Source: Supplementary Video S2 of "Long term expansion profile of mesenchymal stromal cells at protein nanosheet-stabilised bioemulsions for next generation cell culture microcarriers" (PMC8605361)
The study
The authors grow human bone marrow mesenchymal stromal cells on microdroplets of fluorinated oil (Novec 7500) in culture medium. The droplets are stabilised by a poly(L-lysine) nanosheet with the surfactant PFBC and coated with fibronectin. They compare these with solid microcarriers and flat plastic.

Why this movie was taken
It is part of the live imaging of cell-laden droplets moved to a new well without enzymatic treatment. In the Video S2 set-up, droplets on which cells had grown to confluence were placed in growth medium in a well not passivated with PLL-g-PEG, so cells can adhere to its bottom. Single panel, greyscale transmitted light, no fluorescent marker. Methods give one image every 15 min over 20 h, played at 15 frames per second; the related figure legend says 18 h. No clock or scale bar is visible.

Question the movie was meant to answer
Where are the cells over time, on the droplets or elsewhere in the well, and does this change?

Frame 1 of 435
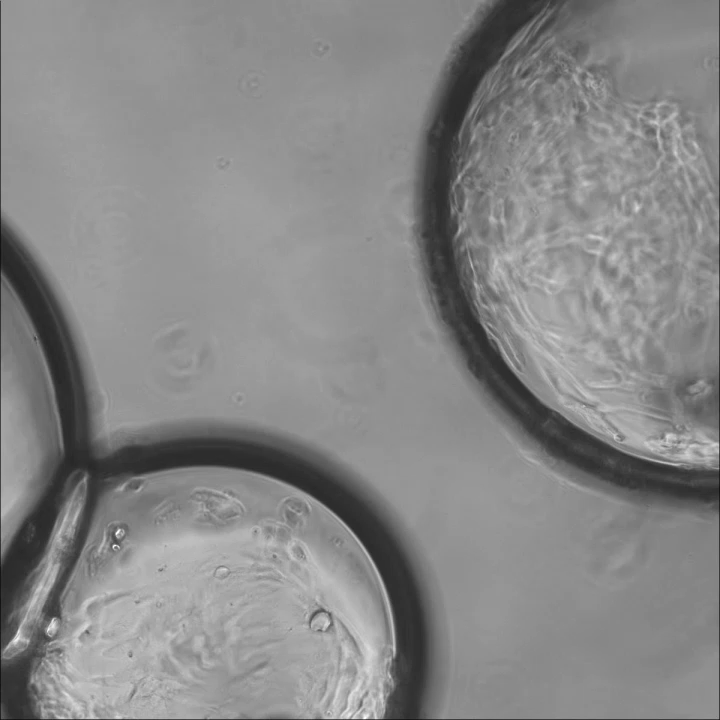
Human mesenchymal stromal cells are anchorage-dependent: their integrins must grip a matrix such as fibronectin, and their actomyosin must pull against something that resists. An oil droplet is liquid, but the poly(L-lysine)/PFBC nanosheet at its surface is known to be stiff enough to bear that traction, so cells can spread and divide on it as on a solid carrier. Here, droplets already carrying cells sit in a well whose bottom has not been passivated, where serum and cell-secreted proteins can probably support adhesion too. The test is whether cells stay, cross to neighbouring droplets or crawl onto the well without enzymes.

At the start, the recognisable cells are on droplets. The largest droplet carries a dense, wrinkled sheet of elongated, overlapping cells, ending in a ragged margin beside apparently bare interface; its folds suggest tension or multilayering. The lower droplet is more sparsely covered, with flattened cells and a few round bodies that could be dividing, loosely attached or dying cells. Bright, elongated material lies where it meets its left neighbour, possibly cells bridging the two. Between droplets I see no clearly spread cells, only faint defocused shapes, so the well bottom looks largely uncolonised, although cells below focus or behind the refracting droplet rims could be missed.

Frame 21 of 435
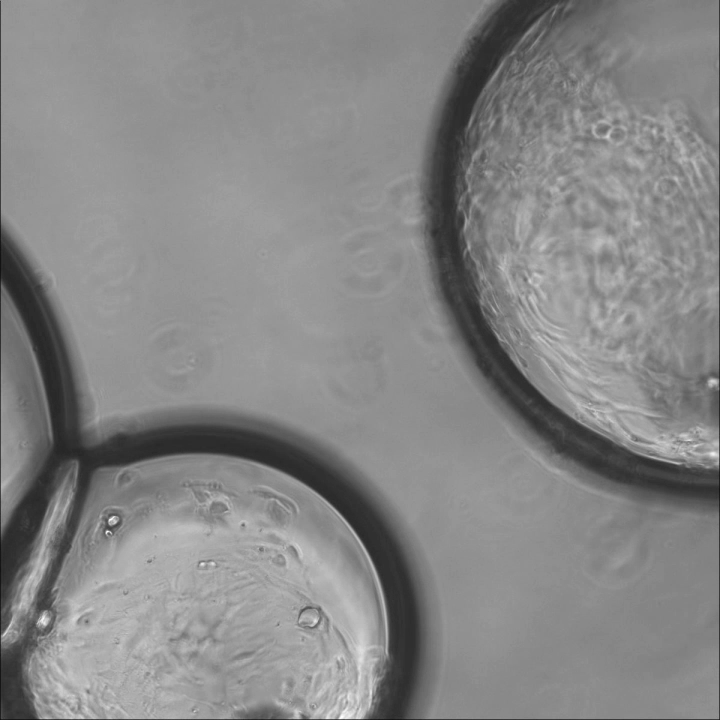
The cells appear to be dividing while still attached to the droplets, which suggests that the nanosheet continues to support proliferation after transfer. On the lower droplet, a small round body near the middle of the sheet is replaced by two smaller, touching ones by about halfway through the interval, and the pair persists without respreading. This fits mitotic rounding and cytokinesis, although a dying cell breaking up could look similar. A second touching round pair stands out near the ragged margin of the large droplet's sheet only at the end. I cannot follow it back to one rounded cell, so it may be a division caught at the split or two cells brought into focus. The larger round cell near the lower droplet's rim stays single.

Toward the top of the lower droplet, cells change outline, and one rounded profile becomes flatter, consistent with spreading or crawling on the interface. The elongated material at the droplet contact persists, supporting a stable cell bridge. I still see no clearly spread cells on the well bottom, so migration off the droplets is not yet evident.

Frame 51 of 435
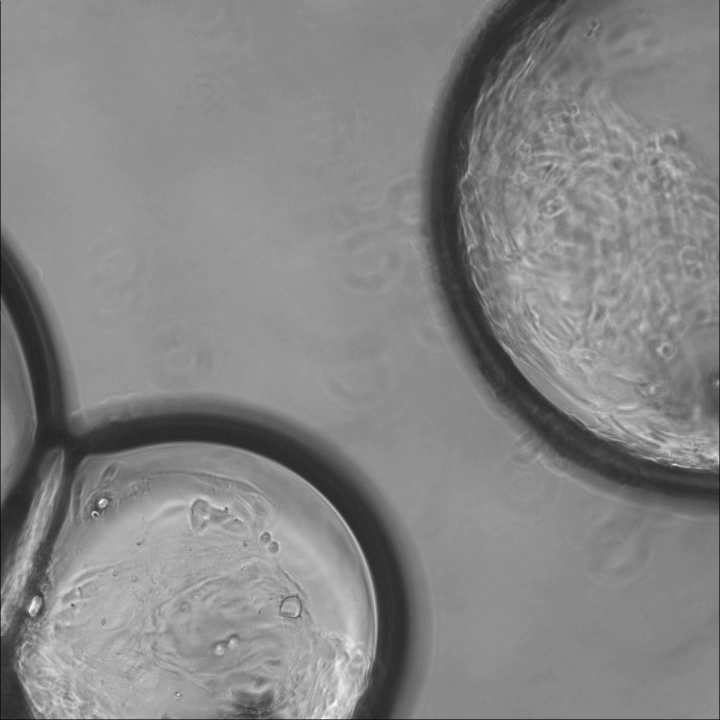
The cells on the lower droplet keep dividing, and at least one earlier pair has now respread, so the nanosheet appears to support the whole cycle of rounding, splitting and re-adhesion. I noted that the central pair persisted without respreading; it has since lost its bright rounded outlines and merged into the sheet, which favours division over death. Later, two more cells round up, one beneath the upper crescent of cells and one low in the sheet, and each becomes a touching pair by the end. The larger faceted body never divides or spreads, so it is probably dead or debris.

Near the top, a compact cell opens into a broad, sharp-edged fan, probably a lamella pulling on the fibronectin-coated interface. On the large droplet, part of the sheet's ragged margin recedes, which could be contraction or droplet rotation. The two touching droplets shift together with the bridge intact. I still see no clearly spread cells on the well bottom.

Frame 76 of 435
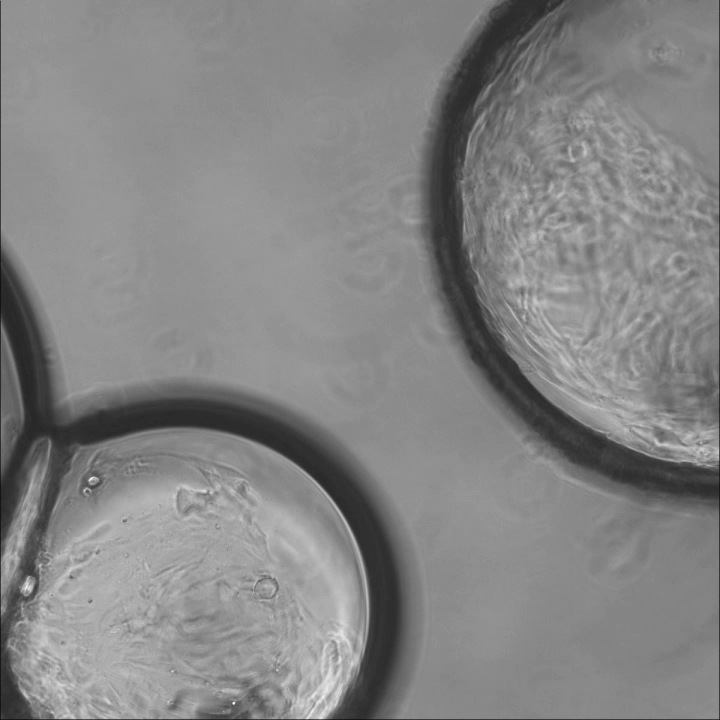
The newborn cells on the lower droplet are re-adhering to the nanosheet, so its interface still appears to support the return from division to spreading. The pair low in the sheet flattens first and merges with its neighbours. The pair beneath the upper crescent lengthens, then also loses its round outlines, leaving thin strands that run from the crescent toward the sheet below. These are probably spreading daughters or neighbours extending processes. The fan-shaped cell keeps its broad, concave edge and barely moves relative to the droplet, as expected of a cell under tension with firm anchors.

On the large droplet, several landmarks shift roughly together, apparently following the curve of the surface. This favours droplet rotation, or the sheet sliding as a unit, over local retraction of its margin. The faceted body becomes somewhat rounder but does not spread, still consistent with a dead cell or debris.

The cell bridge persists, and the well bottom still shows only faint, defocused shapes, with no clear migration off the droplets.

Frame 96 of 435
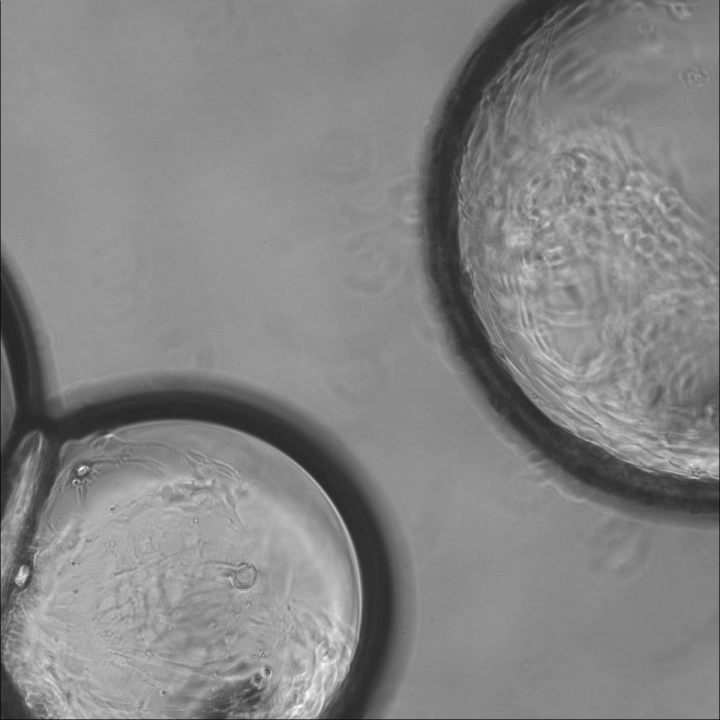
The cells on the large droplet remain one cohesive, tensioned sheet, carried round as the interface beneath them turns or the sheet slides. Its margin, a bright cell pair inside it and a lone cell on the bare interface all travel farther than the droplet itself, and a smooth bare strip near the lower rim fills with parallel, elongated cells. Because so much shifts together, sheet transport explains this better than fast migration, although some crawling could contribute. More round profiles appear near the margin, but focus could reveal these as the surface turns.

On the lower droplet, the fan-shaped cell gives up its broad lamella and narrows into an irregular ridge, probably through retraction, so its anchorage was temporary. Nearby cells draw out long, thin strands along the upper rim. Low in the sheet, one rounded cell is replaced by a touching pair between consecutive images, so another division on the interface is likely. The round body turns faceted again beside a thin strand and moves with the surface, so it is probably attached.

The bridge persists, and the well bottom still shows no clearly spread cells.

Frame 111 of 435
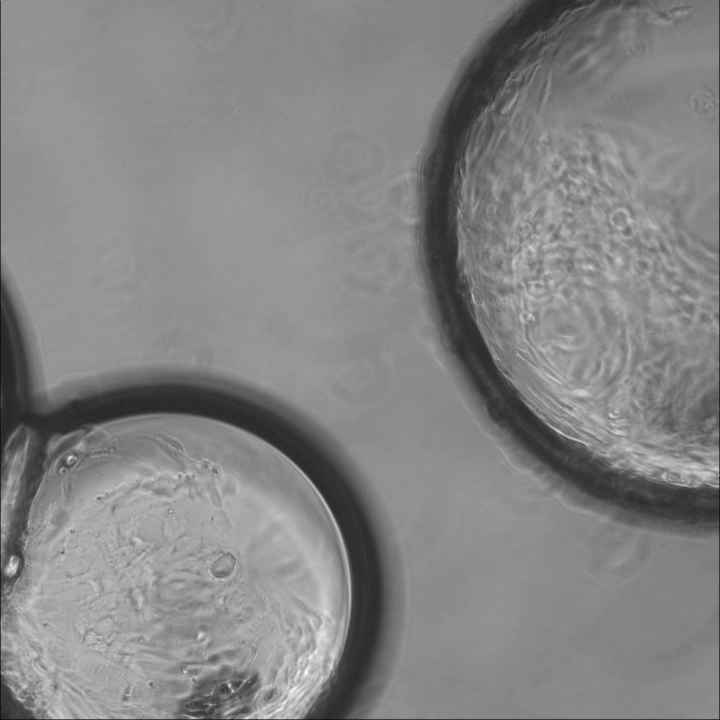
The cells on the lower droplet remodel their contacts and go on dividing while staying on the nanosheet. A long, straight process crossing the sheet disappears, and short, crossing cell edges take its place. This suggests that cells let go of old anchorages and make new ones as actomyosin tension is redistributed. In the upper crescent, a cell thickens to an oval and is then replaced by two touching round bodies, a little smaller than earlier newborn pairs; division is the likeliest reading. Smaller beads on nearby strands are probably retraction remnants or blebs. The round pair low in the sheet loses its outlines, as in respreading, while a neighbouring oval profile darkens and fades. The large body loses its visible link to the neighbouring strand and stays unspread. It shifts farther than the droplet itself, so its attachment now looks looser.

Beneath the lower droplet's bare interface, broad, defocused stripes come into view, perhaps cells on its underside or on the well below it.

On the large droplet, the lone cell and the sheet margin keep moving along the curved surface, supporting continued collective transport. A distinct round cell near the margin could be mitotic, but could also have rotated into focus. The bridge holds, and no clearly spread cells appear on the well outside the droplets.

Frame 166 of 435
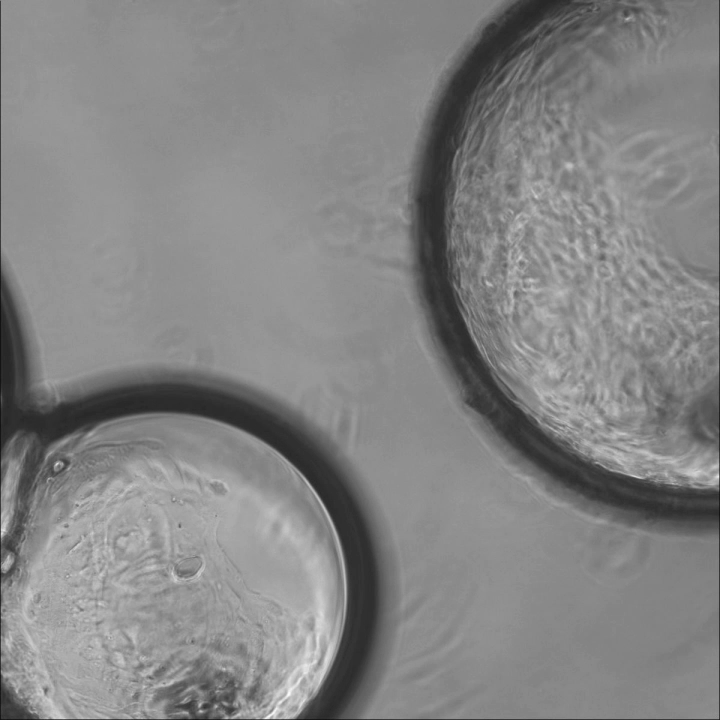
Cells have probably begun colonising the well bottom, and one already crosses from droplet to droplet. Early in the interval, elongated, striped shapes, out of focus but cell-like, push out from beneath the lower droplet's outer flank and extend away from it. A little later a striped cell emerges from the large droplet's flank, crosses the open gap in about two hours and reaches the lower droplet's rim. Its steady path and changing shape fit crawling better than drift, and thin processes then reach out from near where it left. A likely route is from the droplet's underside, where cells can touch droplet and well at once and pull themselves across. This is the first sign of transfer; the focus leaves adhesion unproven.

On the lower droplet, the round pair in the upper crescent elongates and respreads, supporting division. Cells along the bare interface draw out a long, thin, concave edge, probably a lamella under tension between anchors. The faceted body is carried inward with the shifting sheet and still does not spread. The large droplet's sheet stays cohesive, but its landmarks stop following their earlier course and shift toward the flank facing the gap. Its distinct round cell disappears from view, by respreading or moving out of focus. The bridge holds.

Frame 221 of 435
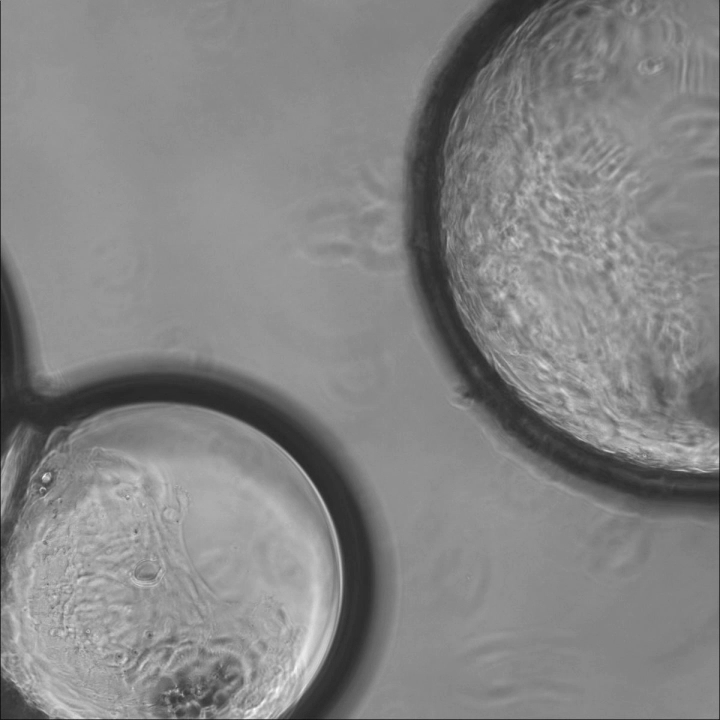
The cell that crossed the gap probably passes beneath the lower droplet: its stripes meet the rim, similar shadows appear just inside, and they slide inward under the bare interface. Colonisation of the well elsewhere probably continues. Defocused, finger-like shapes beside the large droplet's flank become clearer and reach farther out, as expected of cells extending from its hidden underside. Beside the lower droplet, striped shapes now lie farther out, consistent with crawling away. A small tuft also protrudes from the large droplet's rim, perhaps a cell reaching into the medium. Focus still prevents confirmation of adhesion to the well.

On the lower droplet, the upper arc of cells collapses toward the sheet and is replaced by a taut, concave bundle along its margin, leaving more bare interface. Actomyosin contraction between the remaining anchors could explain this; in other work, gaps in dense mesenchymal cultures were associated with fractures in weak poly(L-lysine) nanosheets [PMC11468436]. The unspread body travels toward the droplet contact, well beyond the droplet's own drift, so sheet shortening or rotation probably contributes.

The large droplet behaves oppositely. Its sheet reverses course and cells again cover much of the interface exposed earlier, through rotation, sliding or spreading. Its margin becomes less distinct, and rounded profiles appear above it, either dividing cells or cells rotated into view. The elongated bridge persists.

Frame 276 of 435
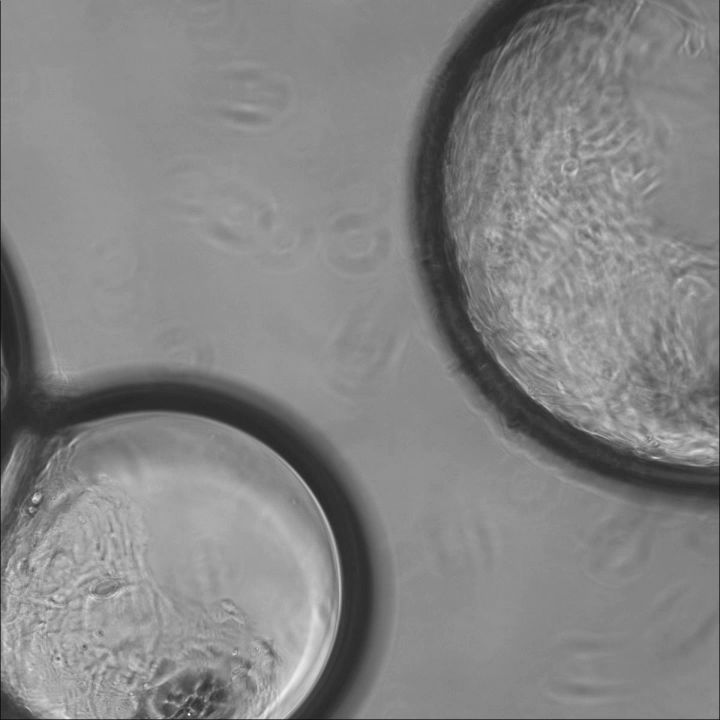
Mesenchymal cells are now leaving the large droplet in numbers and spreading over the well bottom, which makes my earlier reading of transfer much firmer. The finger-like cluster at its flank breaks up into separate bodies: one moves away first, and a second follows on a different path, while another elongated shape emerges farther along the flank. Drifting debris would probably move together; these diverge and change shape, as crawling cells do. A round body left near the droplet stays in exactly the same place once the others clear it, so it may be an inactive cell or debris rather than a slow emigrant. Beyond the lower droplet, a striped shape also creeps farther out. Adhesion is still inferred, since these cells are out of focus.

On the lower droplet, the sheet draws back and its taut marginal strands shorten and fade, enlarging the bare interface, beneath which round and striped shadows persist. The unspread body again shifts toward the contact, so contraction or droplet rotation continues. The large droplet remains densely covered, so only a minority has visibly left. Its rim tuft flattens away, and the bridge persists.

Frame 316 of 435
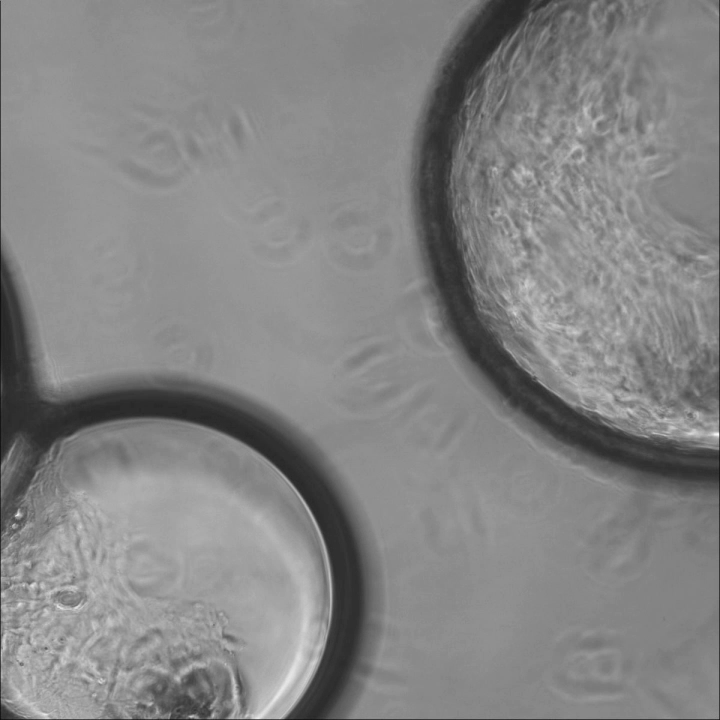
Mesenchymal cells keep leaving the large droplet, now as a further group. Around mid-interval, slender processes reach out from beneath its flank. They lengthen, and by the end striped, elongated bodies lie clear of the rim, with another rounded profile emerging behind them. This sequence supports crawling from the hidden underside onto the well, probably because the unpassivated plastic has adsorbed adhesive proteins. Of the earlier emigrants, the two leaders come together and travel farther as a changing pair, whereas two round bodies left along their path do not move. A striped cell far from the droplets compacts into a rounder form, then begins to lengthen again, perhaps around division or between crawling steps.

On the lower droplet, the unspread body and beads move toward the droplet contact, so sheet shortening or rotation continues and more interface is laid bare. A blurred round shape beneath the bare interface, replacing stripes seen there earlier, is probably a cell under the droplet. The large sheet remains dense, with several round cells, possibly mitotic. The bridge persists, though the drifting droplet is carrying it toward the limit of view.

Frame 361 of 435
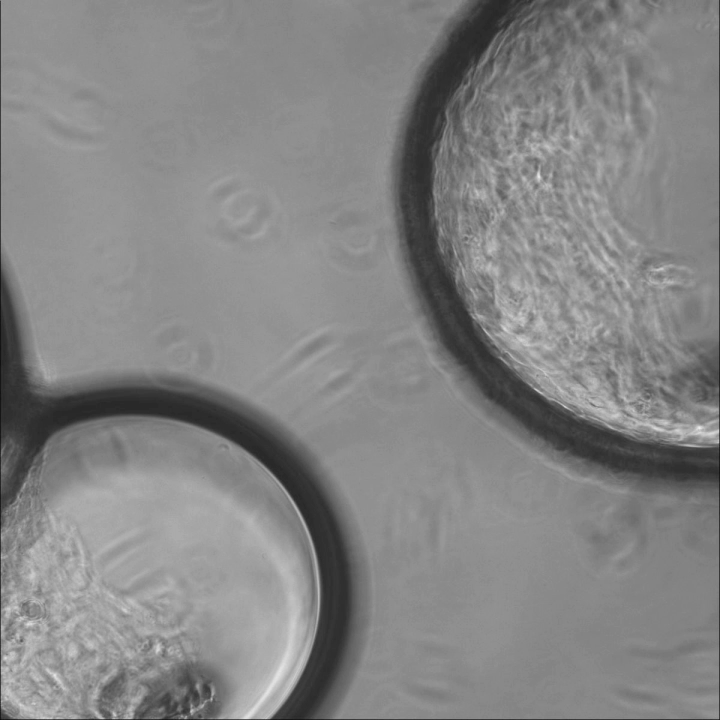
Mesenchymal cells that left the large droplet now move independently across the well, which favours crawling over drift. The two leaders separate: one continues outward, while the other turns back toward a rounded neighbour until I can no longer separate them. Another rounded body nearer the droplet stays put, so it may be settled, inactive or debris. The second group stretches across the gap toward the lower droplet, probably pulled by leading protrusions, but contact is unproven. The distant cell that had compacted elongates again, so its rounding was temporary; I cannot see whether it divided.

Beneath the lower droplet's bare interface, the round shape gives way to elongated stripes, strengthening the idea of cells spreading underneath. The unspread body and sheet margin keep shifting toward the droplet contact. On the large droplet, cells align along the concave margin, suggesting sustained tension, while a rounded cell or pair comes into view there and then blurs. Most visible cells remain on droplets.

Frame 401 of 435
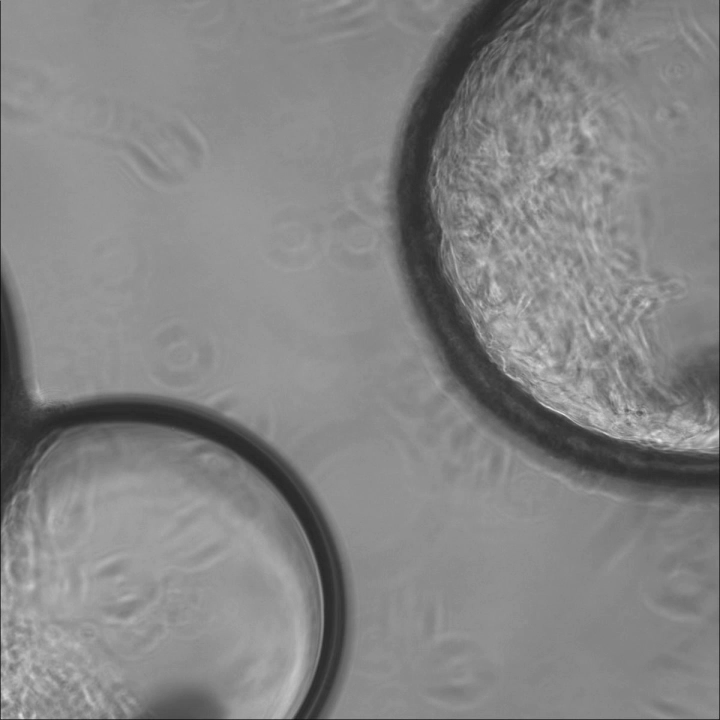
A second mesenchymal cell now probably travels from one droplet to beneath another by way of the well. The leading striped cell of the large droplet's later group crosses the gap, reaches the lower droplet's rim and slips from view, while a faint rounded profile then appears just inside that rim. This could be the same cell crawling underneath rather than boarding the interface. The emigrant that had turned back lengthens, briefly forks and heads outward again. It first draws the round body along, then lets it go, and that body jumps back almost to its old place within one image, perhaps because a tether or tail recoiled. More striped cells emerge from the large droplet's flank, so emigration continues. Near the lower droplet, a long striped cell rounds up abruptly at the end, perhaps to divide.

The lower droplet's sheet withdraws gradually, then abruptly near the end, as the droplet lurches and its dark rim thins. The large droplet stays equally sharp, so the lower droplet itself probably rolled, settled or changed shape, perhaps as anchors gave way under tension. The bridge has drifted out of view, so I cannot tell whether it holds. More cell-like shapes show beneath the bare interface. The large droplet remains densely covered, with cells at its margin reaching onto bare interface.

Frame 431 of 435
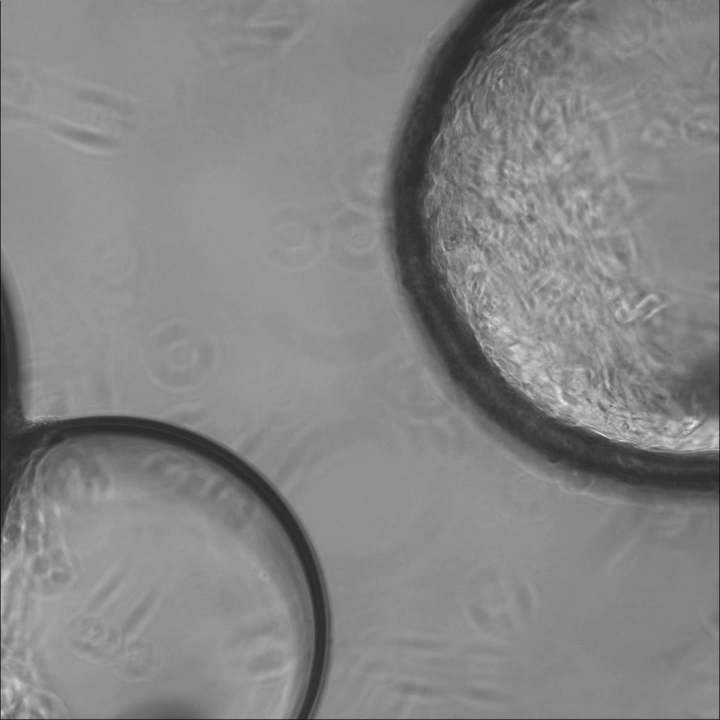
Mesenchymal cells keep dispersing from droplets onto the well, each moving on its own course. A striped cell leaves the large droplet's flank, heads into the open gap over most of the interval and ends more compact. Farther on, the cell that had just rounded stretches back into a long, striped form, as in spreading; crossing lines within it midway could mean two daughters, but I cannot resolve them. The earlier emigrant continues outward as its rear withdraws. The round bodies left near the large droplet stay put throughout, so those I suggested might be settled cells are more likely inert.

On the lower droplet, the sheet retreats toward the neighbouring droplet, leaving only strands and a touching round pair that could be dividing or retracting cells. The droplet keeps drifting at a nearly constant outer size while its dark rim stays thin, so it has probably rolled or changed shape rather than shrunk; contraction of the sheet may still be pulling. Elongated cells beneath it become clearer, and stripes lengthen outside its rim, either crawling out or being uncovered. The large droplet remains densely covered, so transfer is probably real but partial.

